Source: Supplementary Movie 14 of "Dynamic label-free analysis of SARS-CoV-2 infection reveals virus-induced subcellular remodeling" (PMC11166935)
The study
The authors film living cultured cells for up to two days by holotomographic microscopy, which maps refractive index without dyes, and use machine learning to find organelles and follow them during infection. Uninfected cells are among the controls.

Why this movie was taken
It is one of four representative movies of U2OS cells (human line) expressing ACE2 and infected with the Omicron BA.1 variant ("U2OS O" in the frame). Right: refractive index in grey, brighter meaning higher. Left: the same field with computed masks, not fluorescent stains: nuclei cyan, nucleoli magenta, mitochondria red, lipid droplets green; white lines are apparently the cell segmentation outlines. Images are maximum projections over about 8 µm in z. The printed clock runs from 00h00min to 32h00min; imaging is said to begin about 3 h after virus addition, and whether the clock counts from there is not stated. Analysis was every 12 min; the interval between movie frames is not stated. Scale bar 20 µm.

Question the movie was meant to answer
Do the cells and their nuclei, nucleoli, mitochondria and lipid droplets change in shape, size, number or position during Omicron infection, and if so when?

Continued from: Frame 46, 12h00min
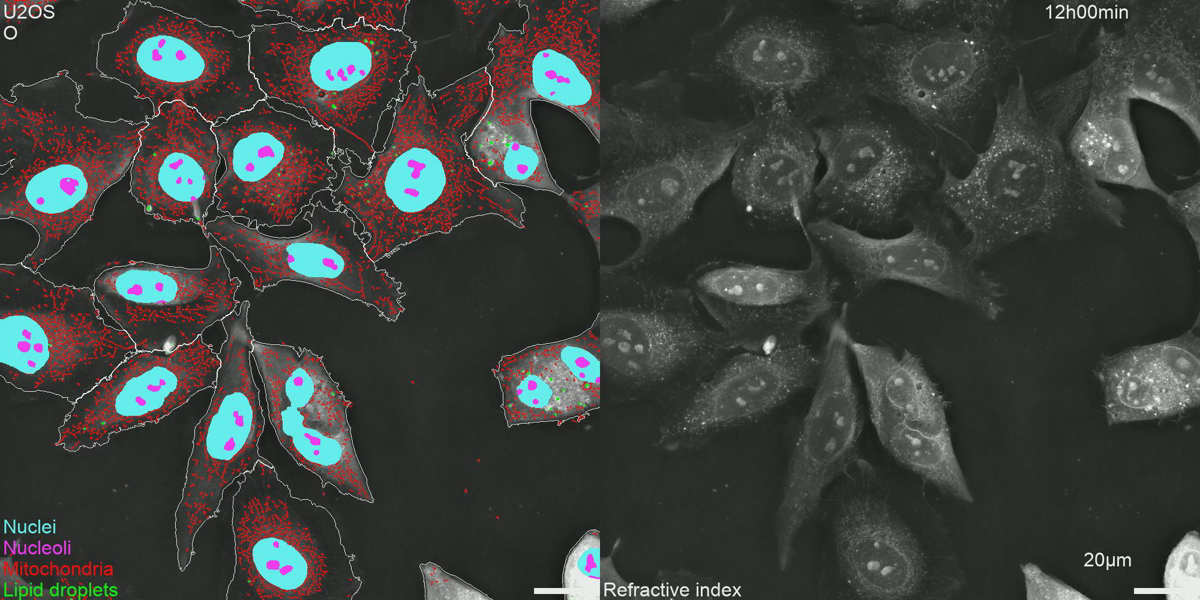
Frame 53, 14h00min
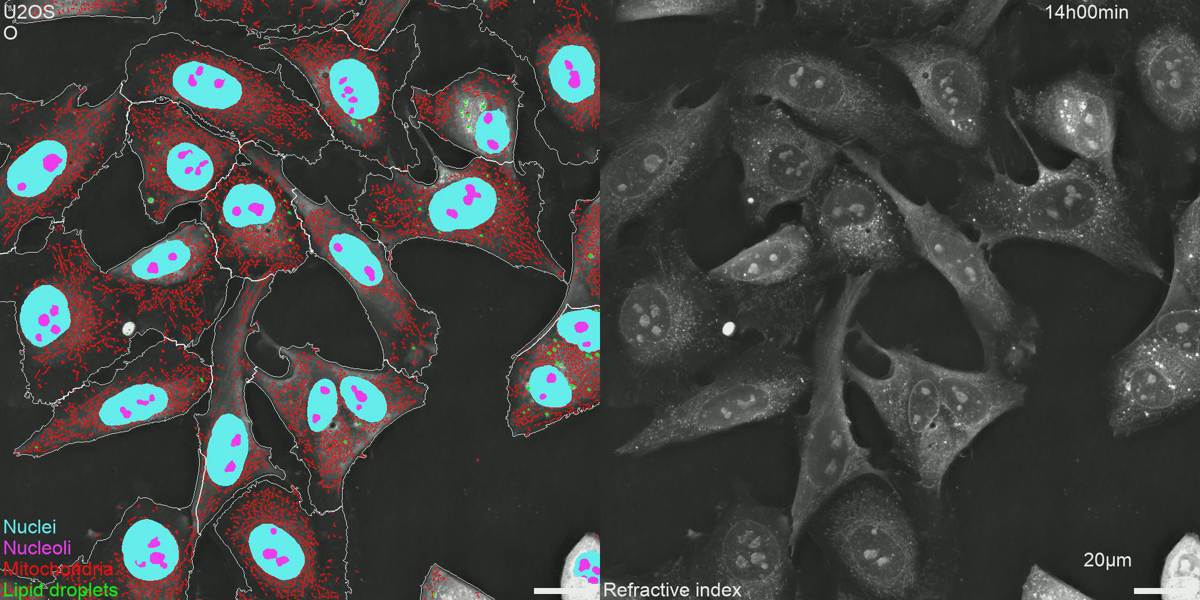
The paired nuclei now look more like those of one syncytium: both stay together while the body around them changes from a tapered spindle into a broad, multi-pointed sheet. They turn from end to end to side by side, and by 14h00 they are masked separately again, confirming that the merged mask was close packing. Granules gather beneath the pair, around a small vacuole, as if both shared one microtubule-organising centre. No boundary is visible between them, though fusion itself was never resolved and one cell lying over another is not fully excluded. The dense pair at the right edge also keeps two nuclei in one outline.

The slender cell turns into the gap. Its nucleus first slips rearward while the front hardly gains ground, then advances about its own length by 14h00, bringing the front to the binucleate cell. A multi-nucleolar cell crawls in below. Most other nuclei remain single and oval, with compact nucleoli, thread-like mitochondria and few lipid droplets, so there is still no population-wide organelle response.

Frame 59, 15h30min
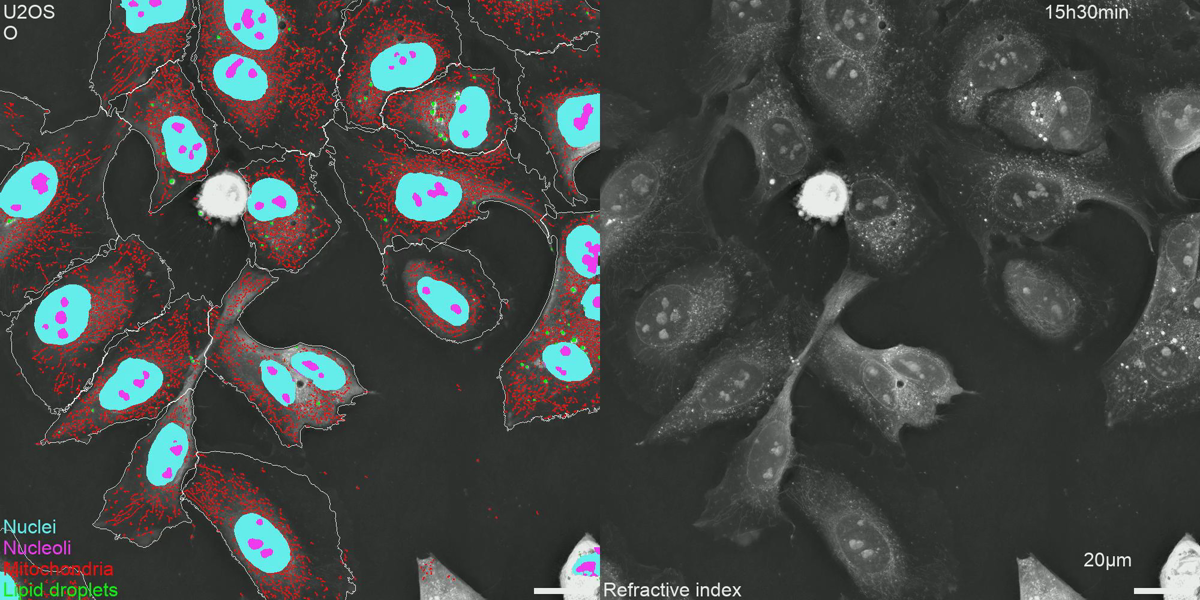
The most abrupt event is one cell's rounding: a small, slender cell beside the upper central cell spreads by 14h30, contracts into a thick body trailing fine retraction fibres by 15h00, and is a dense, substrate-tethered sphere by 15h30. Its nucleus and nucleoli are visible at 15h00 but masked by the density afterwards. Retained fibres and speed fit mitotic entry, in which cortical tension rises and adhesions release; the small surface blebs leave death possible, and cleavage and respreading would decide.

Just above it, a new fusion candidate forms. The boundary between two flat upper cells, still drawn at 14h30, is gone by 15h00, and by 15h30 their nuclei lie close together in one outline. Contact first and nuclear approach second is what fusion would give, though overlap is not excluded this early.

The older binucleate cell keeps its nuclei around the same vacuole as its shape changes, further supporting a syncytium. An arm previously outlined as part of its lower neighbour is now assigned to it, but contact or overlap could explain that. At the right edge, three nuclei now share one outline, raising the possibility of a growing syncytium. The slender migrating cell frees its tail and spreads into an oval. Nucleoli and mitochondria elsewhere look unchanged.

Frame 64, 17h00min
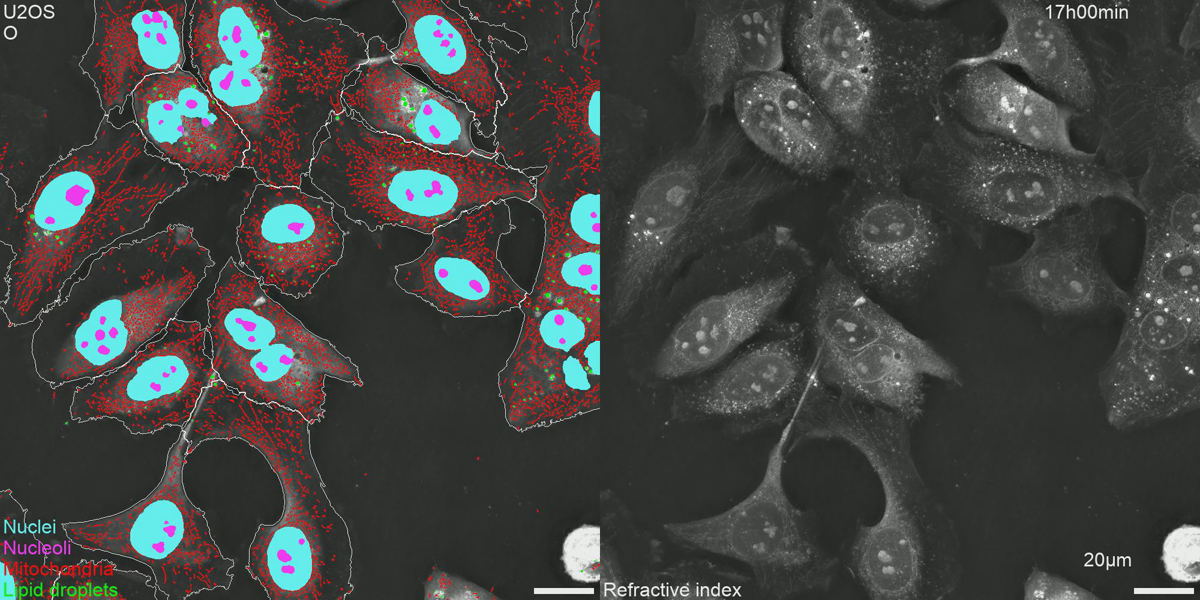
The dense sphere most likely merges with its upper-left neighbour, making another syncytium candidate. It deforms against that cell by 16h00; by 16h30 the sphere is gone and one compact body, with dense granules at its rim, holds two nuclei where there had been one. Mitosis now looks less likely, since no cleavage or daughter pair is seen. Spike–ACE2 fusion would mix the cytoplasms within minutes; respreading over the neighbour, or division plus overlap, remains possible. By 17h00 its nuclear mask is notched, probably from crowded nuclei. The two nuclei sharing an outline above come into contact, and several now share one at the right edge, so multinucleation seems to be spreading locally.

Lipid droplets rise at the same time. They appear in both upper binucleate bodies, whose parents held few, and the droplet area detected in the field grows by about 60% between 15h30 and 17h00. That suggests accumulation inside the fused cells, which from other work SARS-CoV-2 can drive by raising triglyceride synthesis (PMC8548329), although nothing here marks infection.

The older binucleate cell keeps its pair together. The arm assigned to it is actually the lower migrating cell's tail: it stretches thin as that nucleus advances about 25 µm, then loses its upper end, leaving a dense remnant. Nucleoli stay compact and mitochondria mostly thread-like.

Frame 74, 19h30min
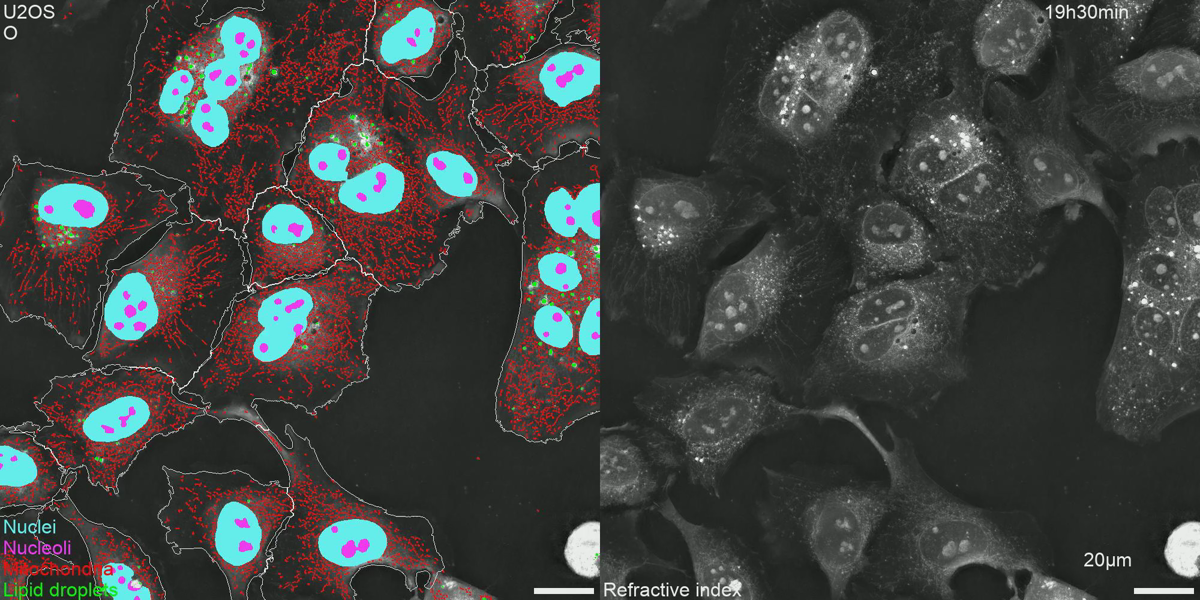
Fusion now looks like the leading change, with two neighbouring pairs apparently joining in this interval. By 17h30 the two binucleate bodies in the upper group share one outline. Their four nuclei, the notched pair now resolved as two, draw into a tight cluster around bright granules and stay there through 19h30. Then the thick droplet-rich cell, contracted against its large-nucleus neighbour at 18h30, loses the boundary between them by 19h00. Its dense cytoplasm thins, and its smaller nucleus presses against the large one by 19h30. Spike on one membrane binding ACE2 on the next would explain such quick mergers, with microtubule motors gathering the nuclei. No membrane opening is resolved, but lasting nuclear clustering makes simple overlap less likely.

The older binucleate cell's nuclei flatten against each other without uniting. Lipid droplets keep accumulating as well as gathering: their detected area in the field grows by about 40% from 17h00 to 19h30, and in the four-nucleus body it rises after its parents have merged. Inheritance explains much of what the thick cell brings, but not this growth; new storage or enlargement past the detection limit are both possible. Single-nucleus cells still crawl with compact nucleoli and mostly thread-like mitochondria.

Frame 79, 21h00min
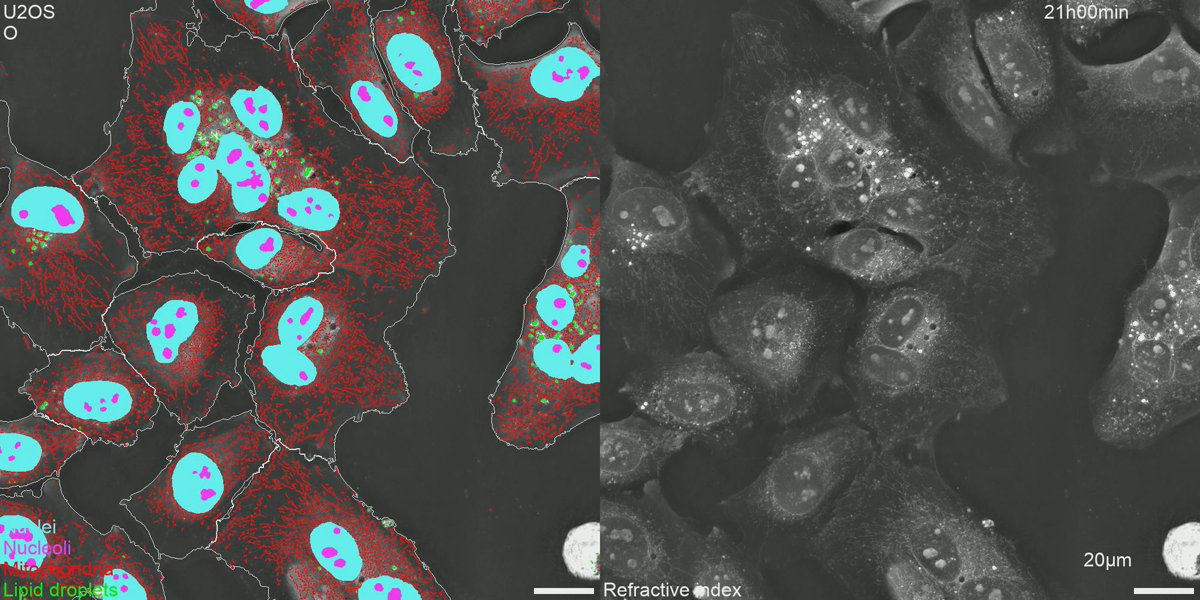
The two upper syncytia have very probably joined into one with six nuclei, so fused cells are now fusing with each other. The boundary between the four-nucleus and two-nucleus bodies disappears by 20h00. Their nuclear groups remain apart at 20h30, then draw together by 21h00 around a single pool of granules and lipid droplets. Contact mixing comes first and nuclear gathering follows, as expected if spike–ACE2 fusion opens the membranes and dynein then pulls nuclei and organelles along shared microtubules. The droplets look pooled rather than newly made.

The older binucleate cell also shares this outline by 21h00, possibly raising the total to eight nuclei. Its pair still keeps its own position and vacuoles, so that merger is tentative.

The small cell between them is a useful caution: it loses its boundary at 20h30, yet is separate again at 21h00 with a gap opening beside it. A lost outline alone can therefore mean overlap. Nucleoli remain distinct and mitochondria mostly thread-like, including in the broad syncytial sheet.

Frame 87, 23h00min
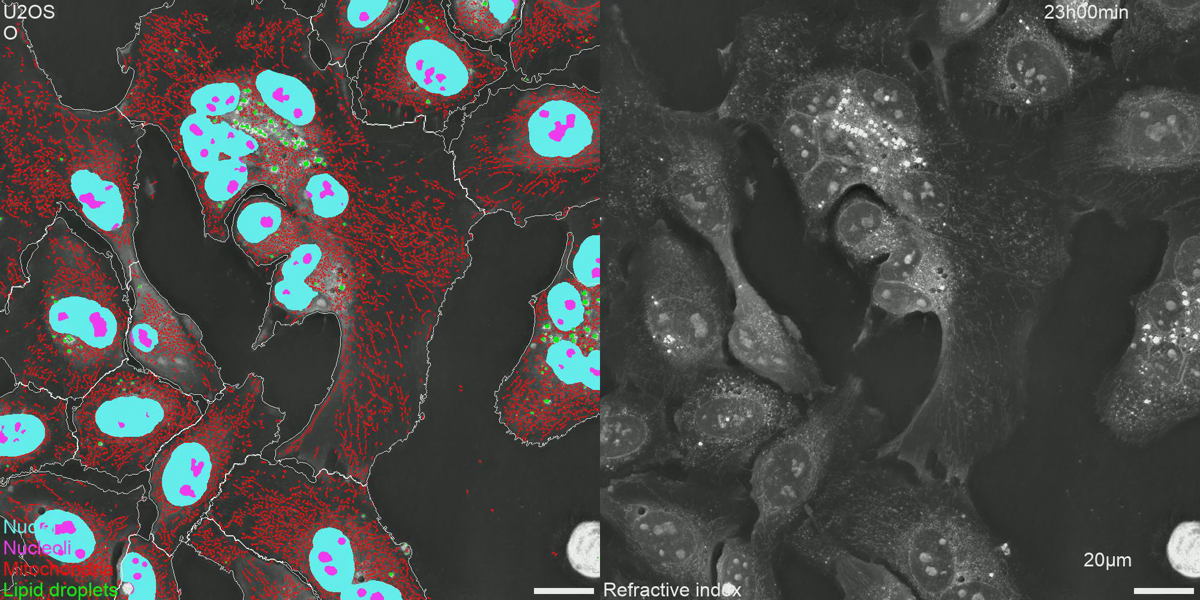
Division and syncytium formation now run side by side: the single-nucleus cell left of the older binucleate body goes through mitosis. Still flat with an angular nucleus at 21h00, it is a dense sphere by 21h30, a cleaving two-lobed body by 22h00, and two elongating daughters with masked nucleoli by 22h30. By 23h00 they flatten apart, joined by a narrowing neck, so nuclear assembly and adhesion recover quickly. Mitosis is therefore not blocked in this cell, whose infection status is unknown. The upper daughter now shares an outline with a sheet arriving from the left; overlap or fusion could explain that.

The upper syncytium's six nuclei arrange around a central band of granules and droplets, as expected if shared microtubules organise one cytoplasm. The older pair moves about 20 µm toward them within a continuous, mitochondria-rich sheet, strengthening the tentative eight-nucleus merger. Its free edge pulls into a deep concave arc between adhesions, suggesting contractile tension. The small cell rounds in its notch; its boundary is partly lost, but fusion is unproven.

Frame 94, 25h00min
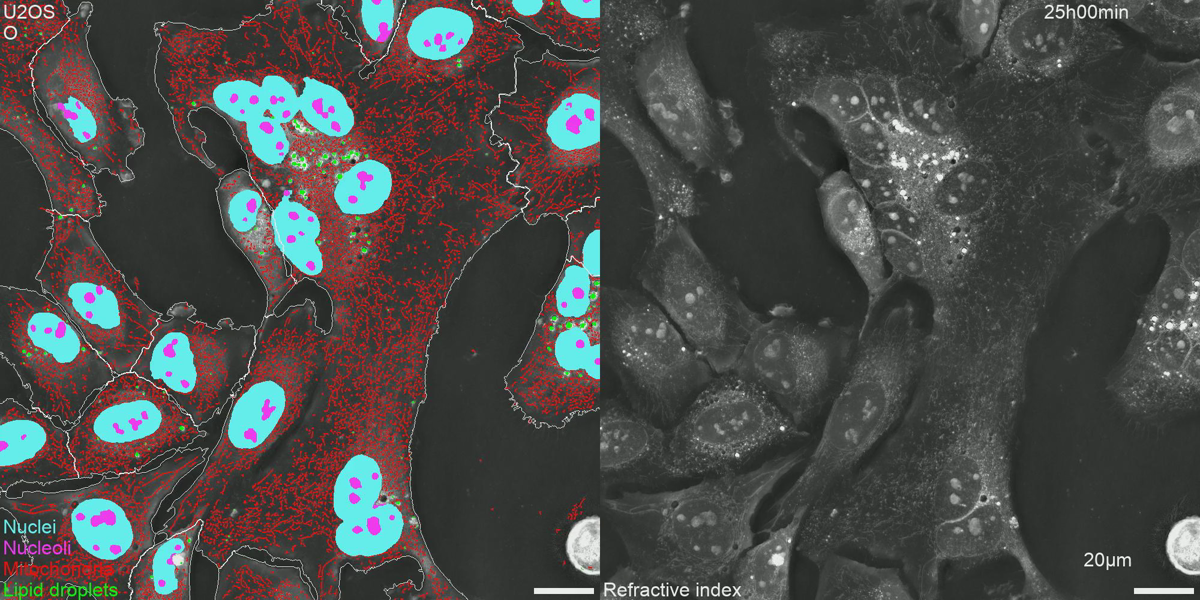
The large syncytium is probably recruiting the binucleate cell below it, and contact again comes before nuclear gathering. The boundary between them is gone by 23h30, and over the next 90 minutes the lower pair moves roughly 25 µm upward into the shared, mitochondria-filled sheet. Microtubule motors could do this after spike–ACE2 fusion, potentially bringing the total to ten nuclei, though no membrane opening is resolved. The original six and the older pair now ring one pool of granules and droplets, strengthening that merger.

Mitosis continues next door. The droplet-bearing cell is a sphere with a dense central band, probably a metaphase plate, at 23h30; by 24h00 two daughters are respreading, and both have masked nuclei at 24h30. The earlier sisters break their neck, and the upper one regains a boundary with the left-hand sheet, so overlap now looks likelier than fusion there.

The small cell elongates beside the syncytium, still outlined separately. A migrating cell fills the arc and loses its drawn boundary only at 25h00, too briefly to call fusion. Nucleoli remain compact.

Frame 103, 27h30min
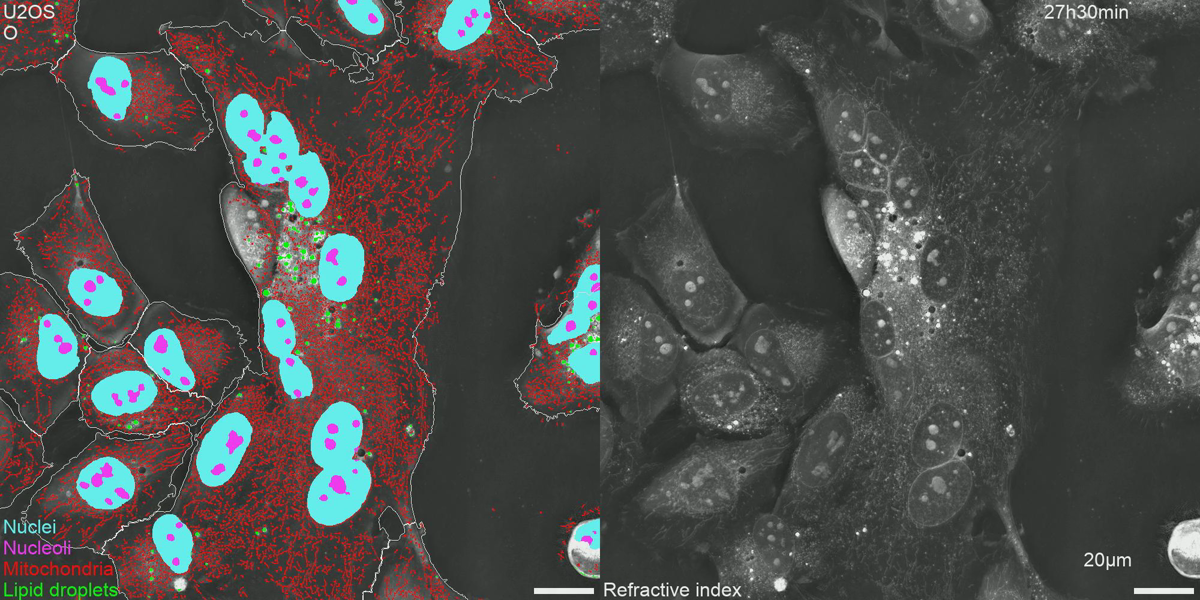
The large syncytium is drawing its nuclei together along one long axis, which strengthens the case that the lower pair belongs to the same cytoplasm. Between 25h00 and 27h30 the older pair moves down about 40 µm and the lower pair rises about 15 µm, more than halving the distance between them, from nearly 100 µm to about 45 µm. The upper nuclei and granule pool move down too. Steady convergence within one mitochondria-filled sheet fits microtubule motors acting after fusion, although sheet contraction could contribute.

The sheet's right edge loses its neighbour, probably to mitosis. Flat with clear nucleoli at 25h00, that cell is a dense sphere by 25h30, leaving an arm and fine retraction fibres, and two touching dense lobes by 26h00, as in cleavage. Its daughters, if that is what they are, have slipped too far out of view to be followed, so detachment or death is not excluded. By 26h30 the arm is gone and the edge nearly straight.

The migrating cell regains its boundary at 26h30, then loses it again while its nucleus moves away from the syncytial nuclei, so fusion remains unproven. The small cell loses its outline, yet a cleft still separates it. Nucleoli stay compact and mitochondria mostly thread-like.

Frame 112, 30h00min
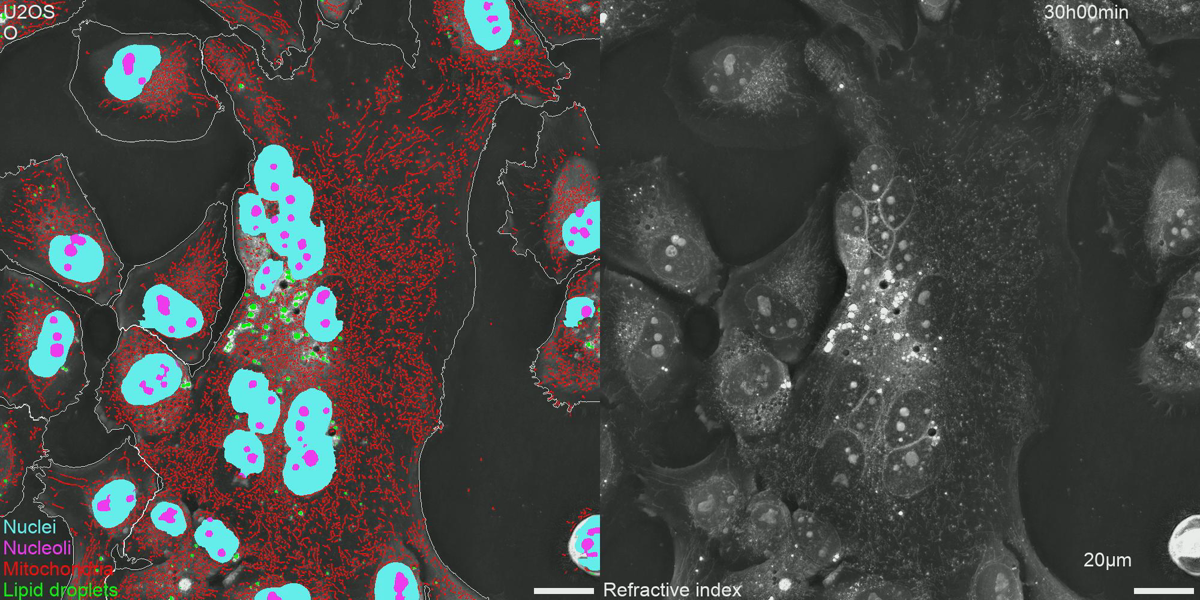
The large syncytium very probably absorbs the small cell in its notch and the migrating cell below. The small cell stays thick and cleft from the sheet through 29h30; within 30 minutes its cleft is gone, its dense cytoplasm thins, and a nucleus sits against the upper cluster. Fusion, with cytoplasm draining into the sheet, explains this well, though respreading onto it remains possible. The migrating cell regains its boundary at 28h00 and loses it again by 28h30. Its nucleus first drifts away, then from 29h00 moves about 13 µm to lie beside the older and lower pairs, which have themselves drawn together. Gathering after contact favours fusion, perhaps twelve nuclei in all.

Division continues beside it: the multi-nucleolar cell is flat at 27h30, a dense cleaving body at 28h00, and respreading daughters with masked nucleoli by 29h00. A dense sphere at the lower right stays round throughout, unlike these quick divisions, so arrest or death is likelier there.

Nucleoli within the syncytium are now smaller and rounder than the irregular, lobed ones of many neighbours, taking up about 8% of its nuclear area at 30h00 against 10% at 28h00. This may reflect altered ribosome production, but is modest. Mitochondria still form short to long threads in the thin sheet, with no measurable shortening.

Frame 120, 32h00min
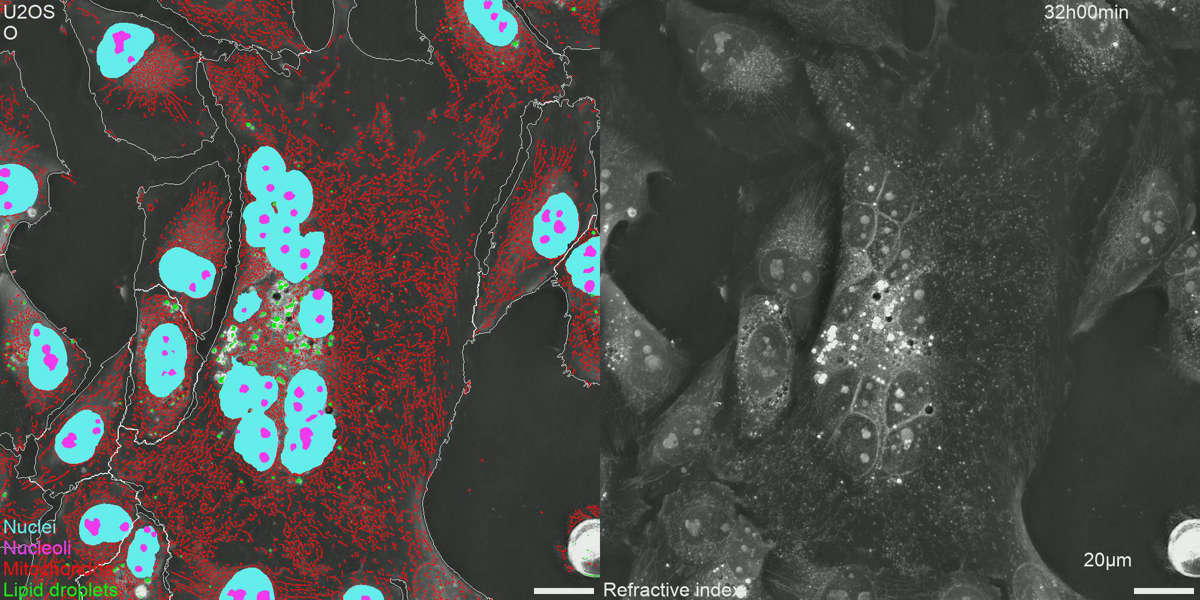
The large syncytium has stopped recruiting for now and is consolidating. Its nuclei stay in upper and lower clusters around the pool of granules and droplets, pressed into flat faces with thin seams between them, so they pack without uniting. The last of the small cell's dense cytoplasm thins away beside the upper cluster, supporting its absorption.

Neighbours still crawl as individuals. Two small-nucleus cells at the lower left lack a boundary with the sheet at 30h00, but regain one and move about 20 µm away, so that was overlap. A third carries its nucleus roughly 25 µm into the gap between cells, its long mitochondria aligned with travel. A foamy, vacuole-filled cell narrows against the sheet yet stays separate; infection could cause the vacuoles, but this is unproven.

Mitochondria in the sheet are on average as long as in that crawling neighbour, so fragmentation is not supported. Syncytial nucleoli stay small and round, about 8% of nuclear area against about 11% outside, and the nucleus last drawn in has lost its lobed nucleolar outline for rounder bodies. By 32h00, cell fusion, nuclear clustering and the droplet pool, no longer growing, are the clearest changes; nucleoli change modestly. The dense sphere remains round, favouring arrest or death.

